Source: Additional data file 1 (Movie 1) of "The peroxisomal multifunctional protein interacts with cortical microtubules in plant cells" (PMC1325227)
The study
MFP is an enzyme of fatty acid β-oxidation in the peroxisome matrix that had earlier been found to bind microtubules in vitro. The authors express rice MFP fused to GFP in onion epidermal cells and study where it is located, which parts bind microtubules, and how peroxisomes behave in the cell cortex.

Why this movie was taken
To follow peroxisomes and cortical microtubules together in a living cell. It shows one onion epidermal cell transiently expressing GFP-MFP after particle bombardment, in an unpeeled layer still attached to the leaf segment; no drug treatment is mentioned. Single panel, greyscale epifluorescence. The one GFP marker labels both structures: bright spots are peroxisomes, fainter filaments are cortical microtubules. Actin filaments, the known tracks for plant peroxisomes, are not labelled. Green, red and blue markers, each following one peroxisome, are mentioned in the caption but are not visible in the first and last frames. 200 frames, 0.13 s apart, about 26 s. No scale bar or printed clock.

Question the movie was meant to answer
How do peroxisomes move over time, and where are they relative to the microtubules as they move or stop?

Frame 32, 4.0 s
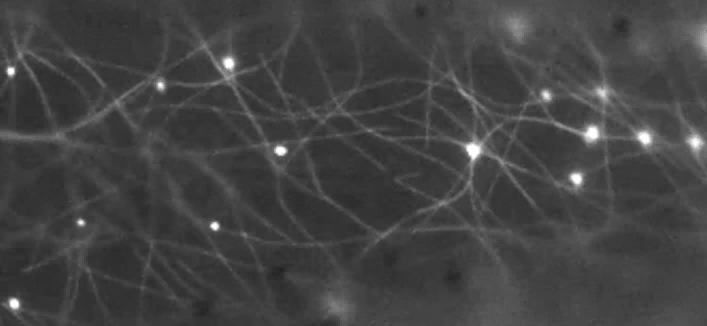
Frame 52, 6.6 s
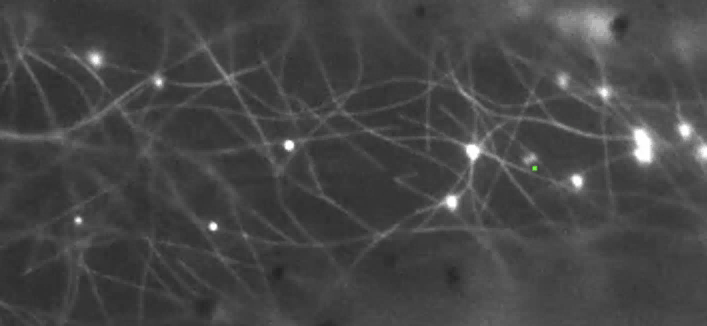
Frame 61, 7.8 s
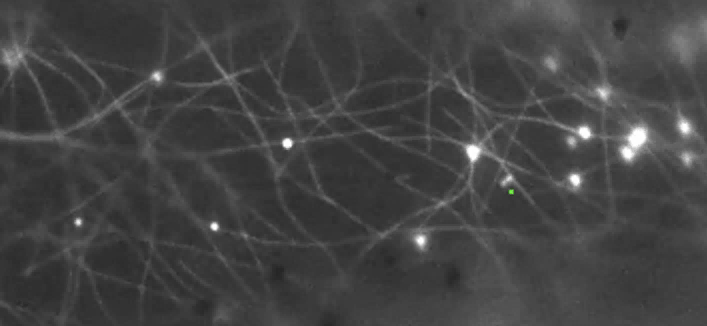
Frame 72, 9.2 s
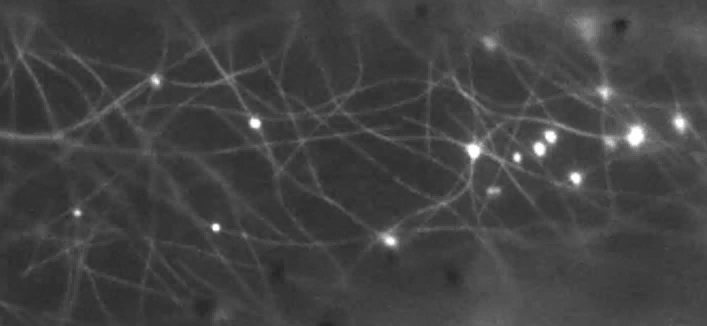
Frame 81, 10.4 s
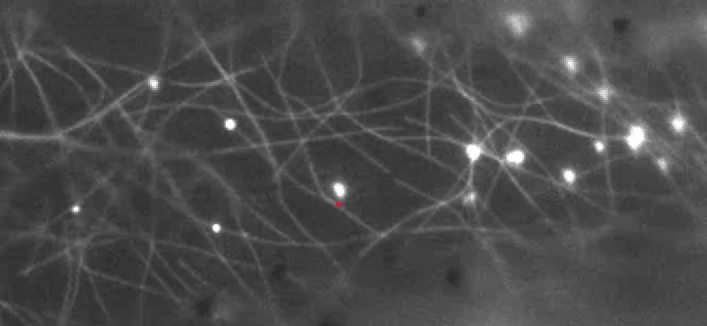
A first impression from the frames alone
Successive peroxisomes reuse one winding multi-segment route for about 22 s. Seen: several peroxisomes of different brightness take much the same dogleg one after another. They leave the thick bundle near the same place, head for the large convergence, pass round or below it and go down the curved bundle. The bright runner does this at about 4-9.5 s, the pair that split there at about 8-13 s, a later small one at about 14-20 s, and another reaches the curved bundle at the end. The bright runner and one small follower then continue along nearly the same mid-array path. Established: plant peroxisomes move mainly on actin with myosin. Inference: the route joins stretches beside microtubules with stretches across open cytoplasm, so it probably maps a stable unlabelled actin path that only partly runs along microtubules. The notes describe pieces of this; the whole route, and how long it lasts, is the unexplained structure.

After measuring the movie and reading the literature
Peroxisomes follow each other down a crooked road
In one onion cell, six peroxisomes follow one another down the same stretch of a crooked road within about 22 seconds and two go on along the rest of it; similar shared roads appear in the one cell filmed without microtubules, so the track is probably actin, but actin was not imaged.

Plant peroxisomes travel mainly by myosin on actin. Actin is not labelled here, so the decisive test of what the road is made of, imaging or removing actin in such a cell, cannot be run.

What is seen is partly what the reader described. Up to 11 peroxisomes enter along one trunk within 3 px SD, under half a peroxisome width. Some turn off or stop. Six go down the descending limb below the large microtubule convergence between about 4 s and the end. Only two of the six continue through the middle of the array. At the bend they are 12-21 px apart, and across all passages the spread reaches 31 px, about 2 um. This meets the reader's own test for refutation at that place. Beyond it the two come within 0.2-4 px at four measured points, about 4 s apart. So the route is a set of shared segments, some narrow and one loose. Long persistence is shown for the trunk and limb, not for the whole.

Reuse is more than chance. Counting only pairs seen together, so that fragments of one peroxisome cannot count, 61% of moving points lie on another's path against 36% expected, and 23 of 37 tracks are mostly shared against 11 expected. My first figure, 74%, was too high. Movies 2 and 3 agree: 15 of 21 and 6 of 11 tracks.

Microtubules are a poor candidate for the track. In four of four parts of the road, runners are no nearer microtubules than shifted copies, although the intervals are wide and partial association remains possible. In the one oryzalin cell, with no visible microtubules, peroxisomes still share a stem; with wider shifts that result was marginal. The paper shows that actin survives oryzalin, and that latrunculin stops travel. Bulk streaming is less likely but not excluded: bystanders were unmoved in three of four passages and briefly pulled in the fourth, the closest.

Actin bundles carrying successive peroxisomes is therefore the best explanation, but an inference. The source paper says peroxisomes move on actin and marks three of these runners one by one; in its text and six figures I found no shared route. 'Peroxisome highways' on labelled actin are already reported in onion and mustard epidermis (PMC2504477). What remains is a measured example of known behaviour, plus a loosening at the bend seen in two or three peroxisomes of one cell.

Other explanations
1) Microtubules as the track, about 3%. For: the descending limb lies beside a curved bundle (65% of points within 8 px). Whole-field fast points are slightly nearer microtubules than shifted tracks (43% vs 36% [32-41%]), and one runner (small pair member) is within 4 px for 73% of its track, although that includes long parking. Against: no excess in any of 4 route parts; shared roads in oryzalin (1 of 1 cell).

2) Bulk streaming through a cytoplasmic channel, about 9%. For: one-way flow; in 1 of 4 passages a bystander at 10-14 px was pulled 2-6 px/frame for about 5 frames. Against: in 3 of 4 passages (17-39 px away) the bystander was not carried along. Only one passage tests close range, besides the one that showed pull, so it is not excluded. Effects of other organelles are discussed in PMC13680970.

3) An ER strand as guide, about 3%. Untestable here.

4) Identity swaps, fragments or chance. Rejected as the main cause by the strict test and by eye.

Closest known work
Nearest: PMC2504477 (opened, passages read): 'peroxisome highways' appear to coincide with thick longitudinal actin filaments labelled by a myosin head or FABD2 in onion and Sinapis epidermis. Same idea, with actin labelled; in the passages read there is no microtubule label and no count of repeated use.

PMC1325227 (source, opened): same cells, actin-based travel, no shared route.

PMC3953408 (opened, passages read): mitochondria moving and turning on circular actin bundles in Arabidopsis root hairs; other organelle and cell.

PMC13680970 (opened, passages read): linear runs along actin and indirect effects between organelles in Nicotiana leaf; bears on the streaming rival.

Left as new: only the count of reuse beside visible microtubules and the loosening at the bend.

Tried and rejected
- First reuse figure (74%) counted fragments that could belong to one peroxisome; replaced by the strict test (61%).
- Microtubule-following of the route: no excess in 4 of 4 parts, but with wide intervals. Whole-field fast points slightly exceed the null. Among long tracks, slow points are on microtubules more than fast ones (53% vs 41%; time points, not independent), consistent with the paper's pausing claim.
- Bulk flow: no pull in 3 of 4 passages, pull in 1.
- Separation for x 90-250 in a check (19 px) is dominated by the small runner after it parked; station crossings used instead.
- Drift and duplicate frames checked, none found.

